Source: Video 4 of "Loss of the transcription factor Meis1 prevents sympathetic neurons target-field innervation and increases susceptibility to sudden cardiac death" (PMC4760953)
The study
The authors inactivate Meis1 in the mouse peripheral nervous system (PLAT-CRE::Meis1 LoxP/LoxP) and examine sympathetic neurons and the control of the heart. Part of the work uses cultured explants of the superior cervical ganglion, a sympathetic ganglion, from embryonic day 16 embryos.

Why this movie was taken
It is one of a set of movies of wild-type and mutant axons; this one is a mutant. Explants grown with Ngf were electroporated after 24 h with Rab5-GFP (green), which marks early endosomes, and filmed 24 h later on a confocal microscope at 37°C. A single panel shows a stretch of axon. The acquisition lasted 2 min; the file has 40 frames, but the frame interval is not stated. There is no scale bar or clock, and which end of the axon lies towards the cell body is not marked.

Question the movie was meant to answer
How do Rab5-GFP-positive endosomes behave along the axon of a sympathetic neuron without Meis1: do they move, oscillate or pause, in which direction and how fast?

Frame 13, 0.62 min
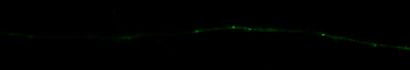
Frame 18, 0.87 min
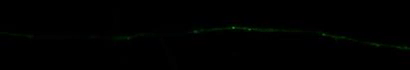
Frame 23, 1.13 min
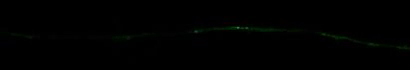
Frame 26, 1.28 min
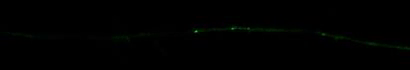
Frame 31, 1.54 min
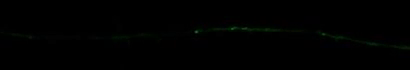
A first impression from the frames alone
A thin strand precedes the one-frame jump, and a punctum remains at the turning point. In frame 22 a thin faint Rab5-GFP strand runs from the bend endosome toward its neighbour. In frame 23 the bright punctum lies along that path, with faint signal trailing to its old place. In frame 24 a bright punctum is back near the original site, and a dimmer one sits almost exactly where the jump had ended. This order would fit a tubule being pulled out, cargo or membrane moving along it, and a fragment being left behind, so it could be sorting or fission instead of simple motor shuttling. It also weakens the second 'oscillation' cycle. The frame 23 punctum may be a different organelle that brightened while the bend endosome dimmed, then stayed as the faint one. The strand and leftover punctum are seen; the tubule, fission and identity readings are inference.

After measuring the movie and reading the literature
Endosome's brief hop leaves a faint spot
In one axon lacking Meis1, a bright endosome left its place for a single frame and came back; a thin thread of signal came just before the hop and a faint spot stayed near where it ended, but with one clear event and slow imaging the movie cannot show whether the endosome shed a piece.

The test that would decide this, fast imaging with a tubule marker, cannot be run here, and the signal budget is too noisy to replace it. What follows concerns one clear event in one mutant axon.

The endosome at the bend is mostly paused, with two excursions to the right. In the second, a faint strand is beside it in frame 22, the bright spot lies 5 px to the right in frame 23 with its old place emptied and a tail behind it, and it is back in frame 24, when a dim punctum sits at x=239 until frame 27. Compression did not make the strand in any of six re-encodings. Sideways axon drift was under half a pixel in these frames, and a reference spot stayed still.

For the first reader's reading: among 36 frames with the spot at home, frame 22 has the most continuous strand, and no peak as prominent as the leftover appears in the 18 such frames before it. Against it: strand and leftover are each only about 3 sd; gap signal is as high in frames 27, 30 and 38; weaker peaks occur in 4 of 18 earlier frames; a similar punctum sits there in frames 37-40 without a hop. The endosome returns brighter, not dimmer, and total signal is flat through frame 24, so it lost no large piece. A small one would be hidden in noise.

The suggestion that the frame 23 spot is another organelle is unlikely, because the bend drops exactly when the gap rises. The neighbour hopped in frame 21 and dimmed afterwards, so exchange is possible but unresolved.

In WT movies, a crude detector flagged 10 one-frame hops in 1224 spot-frames, but none was a clean counterpart on inspection, so I do not claim that the sequence is routine. Video 3 (WT) holds one split-like event: a spot with a tail falls from 1707 to 801 as a punctum departs, with only part recovered (+336). Two overlapping endosomes parting would look the same. Nothing ties the event to loss of Meis1.

The paper plots oscillation as a class in Figure 7C; I found no mention of tubules or splitting. The nearest work opened, PMC4071412, already links endosome reversals to tension and fission, and PMC6385319 warns that axonal Rab5 needs about 2 frames per second, against about 0.33 here. I favour an ordinary out-and-back run over faint membrane (about 50%), with tubulation and a small remnant next (about 28%).

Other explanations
1. Tubule pulled out, membrane moved, small piece left behind (about 28%; 1 clear event, plus a weak punctum of prominence 9-13 after the first excursion). For: the order; strand ranks 1 of 36 for continuity; leftover peak 0 of 18 before, 3 of 3 frames after at prominence 15. Against: the bend spot is brighter afterwards, not dimmer; strand only one frame at z about 3 and 3rd of 36 in brightness; similar gap excess in frames 27, 30, 38; a similar punctum in frames 37-40 without a hop.
2. Exchange with the neighbour (fusion or kiss-and-run), or passing traffic (about 14%). For: the neighbour jumps toward the bend in frame 21 and its window falls from 1511 to 1118 by frame 24 as the bend window peaks at 1540; puncta at 242-245, 240, then 238 in frames 32-38. Against: sds of 153-173 leave transfer unresolved; the bend's gain fades by frame 25.
3. Another organelle brightened while the bend endosome dimmed (about 6%). For: a weak peak in 4 of 18 earlier frames. Against: needs exactly offsetting one-frame changes with a flat total.
4. Codec, focus or axon-motion artefact (about 2%). Against: 0 of 6 re-encodings made a strand; reference spot stable. The original encoder is unknown.

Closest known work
Nearest opened: PMC4071412 (review, passages): early endosomes run, pause and reverse, and abrupt changes are thought to raise membrane tension and be linked to sorting and fission. Same: the process proposed here. Left as new, if real: one possible case in a sympathetic axon.
- PMC6385319 (passages): Rab5 endosomes in hippocampal axons, stationary to processive; says 2 frames per second or more are needed and that slow imaging (0.2 fps) had reported only oscillation. Same: axonal Rab5 and the sampling problem (this movie about 0.33 fps). Differs: no tubule claim in the passages read.
- PMC9845747 (review, passages): motor-driven tubulation and tug-of-war reversals.
- PMC9359993 (passages): kiss-and-run of Rab5 vesicles with sorting endosomes, C. elegans and mammalian cells; matches rival 2 in kind.
- PMC5412567 (passages): spastin and endosomal tubule fission; live GFP-SNX1 tubules in fibroblasts.
- PMC4760953 (source): see above.
Soppina 2009 (tug-of-war and endosome fission) seen only as a reference in a check, not opened.

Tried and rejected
- My earlier claim that such one-frame hops occur at about 1% in WT: withdrawn. The 10 flagged WT candidates, inspected, gave no clean counterpart.
- My earlier use of weak earlier peaks to dismiss the leftover: narrowed. At prominence 15 there are 0 of 18 before frame 22.
- Codec ghost: 0 of 6 re-encodings created a strand.
- Frame 22 as a blend of its neighbours: bend-gap region fits 0.78 and 0.29 of frames 21 and 23 (95%), but the neighbour region fits poorly (73%), so not a whole-frame blend.
- Repeated frames, sharpness loss, axon shift: rejected.
- Signal conservation as a fission test: too noisy.
- Colour as identity: not used; chroma is blocky.

